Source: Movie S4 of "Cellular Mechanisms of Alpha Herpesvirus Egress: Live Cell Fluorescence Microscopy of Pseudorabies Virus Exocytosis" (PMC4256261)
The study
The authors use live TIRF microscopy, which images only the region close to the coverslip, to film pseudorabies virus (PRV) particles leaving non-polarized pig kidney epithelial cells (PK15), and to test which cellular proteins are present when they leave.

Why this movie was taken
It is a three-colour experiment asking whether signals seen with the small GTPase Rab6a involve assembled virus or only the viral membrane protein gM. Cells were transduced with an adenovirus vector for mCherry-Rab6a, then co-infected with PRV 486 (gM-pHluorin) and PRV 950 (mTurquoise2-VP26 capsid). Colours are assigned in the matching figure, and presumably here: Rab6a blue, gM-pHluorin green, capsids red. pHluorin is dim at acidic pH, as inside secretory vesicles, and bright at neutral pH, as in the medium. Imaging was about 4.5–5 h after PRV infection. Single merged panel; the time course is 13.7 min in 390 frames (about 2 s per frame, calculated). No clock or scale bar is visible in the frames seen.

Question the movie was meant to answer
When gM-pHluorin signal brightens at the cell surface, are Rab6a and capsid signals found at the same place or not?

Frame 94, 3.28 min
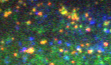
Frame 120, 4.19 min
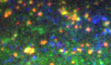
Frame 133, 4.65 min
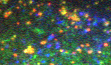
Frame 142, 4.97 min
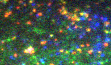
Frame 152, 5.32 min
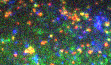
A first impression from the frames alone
A capsid-free gM patch stays in one place for about ten minutes instead of spreading. Frames: from about 3.3-3.5 min a soft-edged, VP26-poor gM patch is visible here. It recurs at almost the same place in most sampled frames (4.65, 6.23, 7.04, 8.56, 9.26, 10.11, 11.73, 12.89 and 13.28 min), changing shape and strength. For most of that time no steady Rab6a lies on it. Rab6a waits beside it from about 12.9 min and overlaps part of it at 13.70 min. Known: free membrane protein normally spreads within seconds to a minute, and pHluorin on retained virions here fades strongly over the same period. Inference: this gM is probably both confined and replenished. Possibilities are a diffusion-limited domain, an endocytic zone collecting gM, a repeatedly used gM-only delivery site, or membrane lying closer to the glass. Note 15 read the patch as free gM dispersing, but its later persistence argues against simple dispersal.

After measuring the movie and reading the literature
A lasting viral-protein patch, cause untested
In one filmed cell, a smudge of the viral membrane protein gM without capsids drifted about a micrometre, brightened, and then stayed put for more than five minutes; freely moving gM marking a fold or close-contact spot of the cell membrane is the simplest explanation, but no membrane dye was used to test it.

Pseudorabies virus puts its membrane protein gM on the cell surface both in virions and as free protein. Free gM should spread within seconds. The first reader saw a capsid-free gM patch that did not, and proposed that gM there is trapped and topped up. What could decide this, a membrane dye, FRAP or an acid wash, is missing, so the cause is untested.

The patch itself, one in one cell, is real. Measured against nearby membrane, green is near zero for the first three minutes, rises through the middle of the movie, and holds at about +74 grey levels from 8.4 to 13 minutes; red is +3 and blue +4. It is the strongest of 1652 capsid-poor positions late in the movie. Surface virions barely shift, so the stage did not drift.

Its history differs from the first description. It grows from a thin band visible by 0.9 minutes, slides about a micrometre over six minutes, and only then rests for nearly six. It is also not alone. Four broad capsid-poor patches last at least five of thirteen time blocks here, and ten do in S1, which loses focus. S2 has seventeen, but only one is clearly broader than particles.

Is gM trapped? The same laboratory measured gM diffusion at about 0.1 square micrometres per second, so a patch this size should disperse in seconds (inference). Something maintains it. Uneven membrane, giving more membrane per pixel, would do so without trapping or special supply, and such false clustering is known for other proteins. The surface haze also fades less than virions, so exchange could offset bleaching.

Several measurements cut against a firm answer. Green rises about tenfold more, as a fraction of local signal, than red or blue, so the whole cell bottom has not simply come closer. Yet this is ordinary for the field: 42 other green places have similar colour ratios. One neighbouring fusion seemed to feed the patch, but a sector away from it later gained as much, and over 132 fusion events brighter haze gained no more than at control times (p=0.80, weak test). That counts against gM capture and equally gives folds no support. Rab6a spots were on the patch in none of 146 frames while it grew and four of the next 130, but 16% and 31% of 251 nearby positions were as empty. Rab6a sits on it in the last five frames.

The passages read in the source paper do not mention the patch. Fig 4J's difference projection hides slow features; Fig 4K has faint haze there, and Fig 5J shows similar bands in another cell. I put membrane geometry at about 50%, a gM-retaining zone at 20% and internal gM at 15%. 'Confined and replenished' cannot be decided here.

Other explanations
1. gM-retaining domain or endocytic zone (about 20%). FOR: gM-rich; in one event (fusion at frames 220-224) the two sectors covering the patch gained 18 and 31 units by frames 230-245, the other ten -17 to +11. AGAINST: by frames 260-300 a sector away from the patch (180 degrees) had also gained 30, and one patch sector had slipped to +13; the patch was already rising; no capture trend over 132 fusion events. No clathrin/AP2 marker.
2. gM in a neutral internal compartment near the membrane, such as ER (about 15%). FOR: pHluorin glows at neutral pH; net-like late texture. AGAINST: nothing decisive; no acid wash or ER marker.
3. Repeated gM-only delivery (about 8%). FOR: some small rises, e.g. frames 185-190, 226-233, 327-330, 351; Rab6a count not unusually low for the neighbourhood. AGAINST: mostly gradual growth; no correlation of gM rise with Rab6a (|r| at most 0.22); 0 of 146 Rab6a frames while it grew. Rab6a-negative delivery not excluded.
4. Cluster of light particles (about 4%). AGAINST: broader than capsid spots (breadth 0.66 v 90th percentile 0.49), drifts, grows while particles fade.
5. Artefact (about 3%): drift, scaling, noise and unrelated short spots are not supported.

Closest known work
Nearest: PMC4959669 (opened, passages). Same group, probe and cell; gM diffuses freely after fusion, D about 1e-9 cm2/s, with a slow component put down to membrane heterogeneity and protein interactions. Left as new: one gM patch followed for minutes as it drifts and settles.
PMC11217499 (opened, passages): uneven ventral membrane makes evenly spread proteins look clustered, told apart by a membrane marker. Same principle; no virus, no gM.
PMC10883806 (opened, passages): HSV-1/PRV particles build up at preferred exit sites; particles, not capsid-free gM.
PMC7443568 (opening of abstract only): topography explains varied diffusion readings.

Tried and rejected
Rejected explanations: stage drift and repeated frames; noise at a picked place (1652 positions); whole-cell-bottom lift.
Own claims withdrawn after retest: that the patch is more gM-selective than the rest of the field (masked ratios are typical; the earlier 0.15-0.17 slopes in a check were largely virions and Rab spots); that Rab6a is unusually rare there; that neighbouring fusion feeds it lastingly and selectively.
Other: whole-field green shift is mostly zero with occasional 1-2 px steps, so no general flow was shown. The first S1/S2 scan used the wrong scale; a check repeats it at 8.3 px/um.

